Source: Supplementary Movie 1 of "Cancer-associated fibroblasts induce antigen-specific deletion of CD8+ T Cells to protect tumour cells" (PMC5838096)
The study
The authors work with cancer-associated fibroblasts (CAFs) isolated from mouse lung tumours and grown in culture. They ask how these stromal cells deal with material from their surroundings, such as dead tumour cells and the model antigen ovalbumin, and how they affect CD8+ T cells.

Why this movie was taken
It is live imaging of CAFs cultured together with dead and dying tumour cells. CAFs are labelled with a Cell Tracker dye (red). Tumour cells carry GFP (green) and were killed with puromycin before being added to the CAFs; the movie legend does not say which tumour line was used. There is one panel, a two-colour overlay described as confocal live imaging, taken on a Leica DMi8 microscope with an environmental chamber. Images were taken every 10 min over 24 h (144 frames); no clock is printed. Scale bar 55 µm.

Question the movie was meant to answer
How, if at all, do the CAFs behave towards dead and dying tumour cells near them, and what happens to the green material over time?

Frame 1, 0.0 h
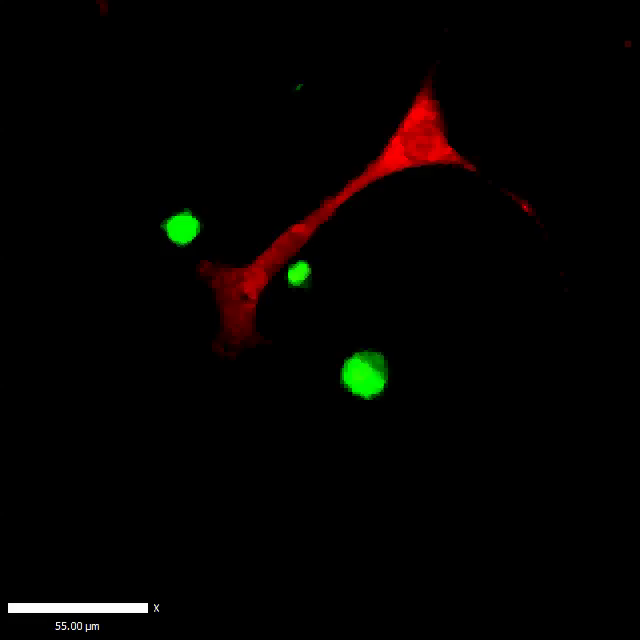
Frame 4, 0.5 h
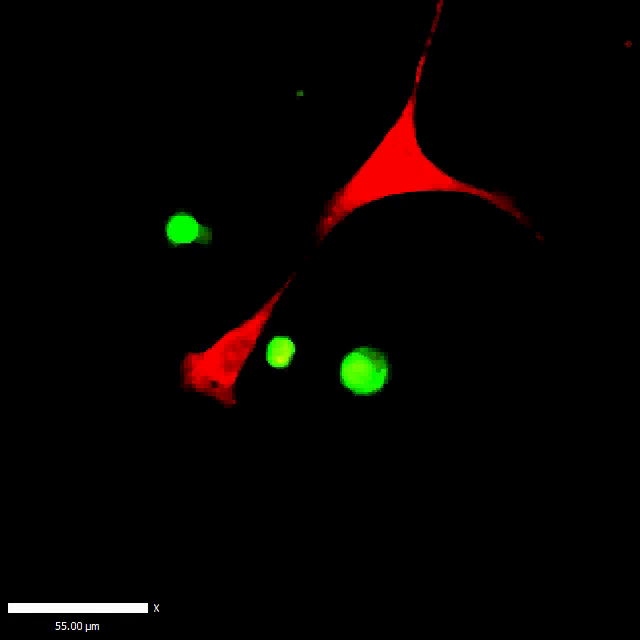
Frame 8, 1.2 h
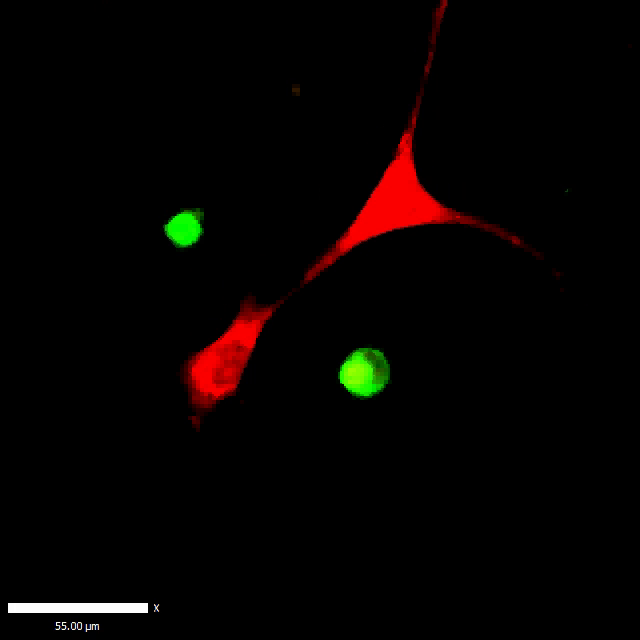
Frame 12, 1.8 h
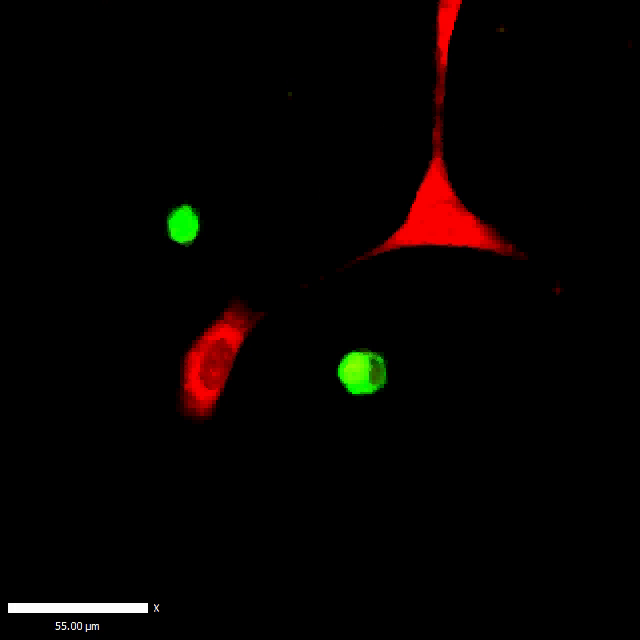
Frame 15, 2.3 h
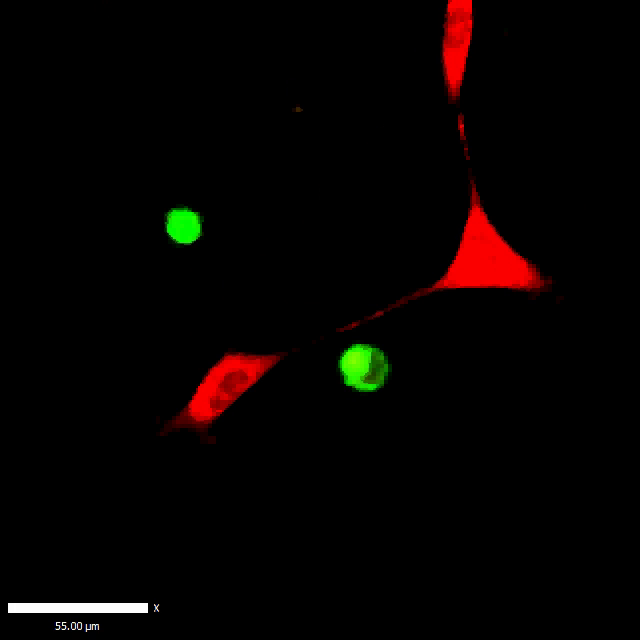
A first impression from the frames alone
The large GFP body may already be a cell inside a cell before any CAF touches it. Seen: from the first frame a dense GFP part sits beside a dimmer, GFP-rimmed compartment. At rest it is about 13 µm across, similar to the body of the separate smaller tumour cell. It regains this size after each deformation, changes position relative to the pocket, and at 18.5 h lies within a dimmer GFP rim. The dimmer part changes shape on its own, from round to a 45 µm spindle to thin strips. Inference: the sphere could be a condensed corpse already inside another cell. The host could be a living tumour cell or a weakly dyed CAF that fed before imaging, since faint Cell Tracker shows in the pocket before contact. Either would change the meaning of the movie: engulfment could predate it, and the visible CAFs would then be handling an existing phagocyte. The alternative is one dying cell with condensed GFP cytoplasm and a vacuole.

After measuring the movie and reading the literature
A dying-cell target may already contain another cell
In one movie meant to show fibroblasts eating dead tumour cells, one green target (of two that stay in view) has, from the first frame, a bright part beside a dimmer part that later stretches out, so it might be one tumour cell holding another, but a single unusual cell explains it nearly as well.

What cannot be tested comes first: nested cells need a DNA stain, a membrane marker and a z-stack, and a living host needs a viability test. None exists here. Everything below is one body, of two stationary green bodies, in one movie.

The movie was made to show fibroblasts (CAFs) taking up dead tumour cells. From frame 1 its main target, 19-20 µm across, has a saturated dense part and a dimmer pocket. Before CAF contact at about frames 44-45, the dense part rolls about 100 degrees round the body and back. After contact the body lengthens to 45 x 18 µm and still has an oval, GFP-poor area like a nucleus. Late, a ball of about 12 µm remains, similar to the dense part of the other body.

So the reader's description holds in outline, with corrections. CAFs are attached while the body stretches, so it may be pulled. The dense zone is not a constant sphere: it grows and wraps the pocket at frames 55-61. Enclosure is unresolved before contact, complete at frame 132, and absent at five other late frames measured.

A red-channel test gives modest support for two compartments. Before contact the region round the ball is redder than the ball in 0 of 32 frames. At least 4 µm from CAFs it is redder in 11 of 20 frames at 51-72 and in 40 of 42 late frames. Against this, region red falls with distance from CAFs, so overlap contributes, and the ball's own red loss is matched by a fall in the untouched body and in the CAFs. Only the region's rise is unexplained by that trend.

Faint red in the pocket before contact does not make the host a CAF, since the untouched body's dim lobes share it.

I put a tumour cell holding a tumour-cell corpse at 40% and one cell with packed GFP beside its nucleus at 38%; the data do not separate them. The paper describes scavenged debris; its Fig. 1e shows this structure, near frame 94, without comment. The other material viewed, Fig. 2 and Supplementary Figs 1-3, does not show it.

Uptake of dead cells by live neighbours of the same line is known (nearest, PMC6695441), as is engulfment by treated tumour cells. If right, this is one more case of a known kind. A later wrapping of a CAF is possible but overlap explains it equally.

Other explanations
1) One tumour cell with condensed GFP cytoplasm or a large GFP inclusion beside its own nucleus, about 38%. For: only one nucleus-like pocket before contact; dense zone deforms; the upper body also has dense and dim lobes. Against: a discrete ball persists with dim green around it in some frames, and stays red-poor beside a redder region.
2) Two adhering or overlapping tumour cells, not nested, about 11%. For: ball at the edge in many frames. Against: shared near-round outline for 7 h and no separation under deformation.
3) Weakly dyed CAF that fed before imaging, about 8%. For: faint red in the pocket before contact (R 20-46 in frames 4-43). Against: the then-untouched upper body's dim lobes show the same (R up to 47 with G about 106).
4) Saturation or display artefact alone, about 3%. Saturation distorts size, but raw G still shows two parts; bleed-through cannot make the green-saturated ball red-poor late.

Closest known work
Nearest opened: PMC6695441: viable cells of 21 normal lines engulf heat-killed cells of the same line; round inner cell and crescent host nucleus. Same geometry and dead-with-live mixing; differs in two colours, DNA stain, normal cells, counts.
PMC9632905 (opened): doxorubicin-treated senescent human and mouse tumour cells engulf neighbours live; uptake of dead or dying cells mentioned. Differs in drug, labels and time scale.
PMC12218370 (opened): mutant-p53 cancer cells as hosts; requires crescent nucleus, vacuole and two nuclei in one plane, which this movie cannot show.
Abstract only: PMC10453162 (melanoma lines phagocytose), PMC7864402 (uptake of dead cells of own kind), PMC10561721 (breast cancer cells engulf stromal cells).
Left as new: only that one target in this paper's movie may be such a structure before CAF contact. No new mechanism.

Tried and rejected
Pocket red as proof of a CAF host: rejected by the upper body. Ball's red loss as specific: rejected, upper body and CAFs also fall. Frame-to-frame shape change as sign of life: uninformative, large 32.7, upper 33.8 early and 40.3 late. Rim width before contact: inconclusive. Sphere tracking jumped at frames 85, 118, 121, and some panels caught the scale bar. Movie 2 as repeat: not testable.

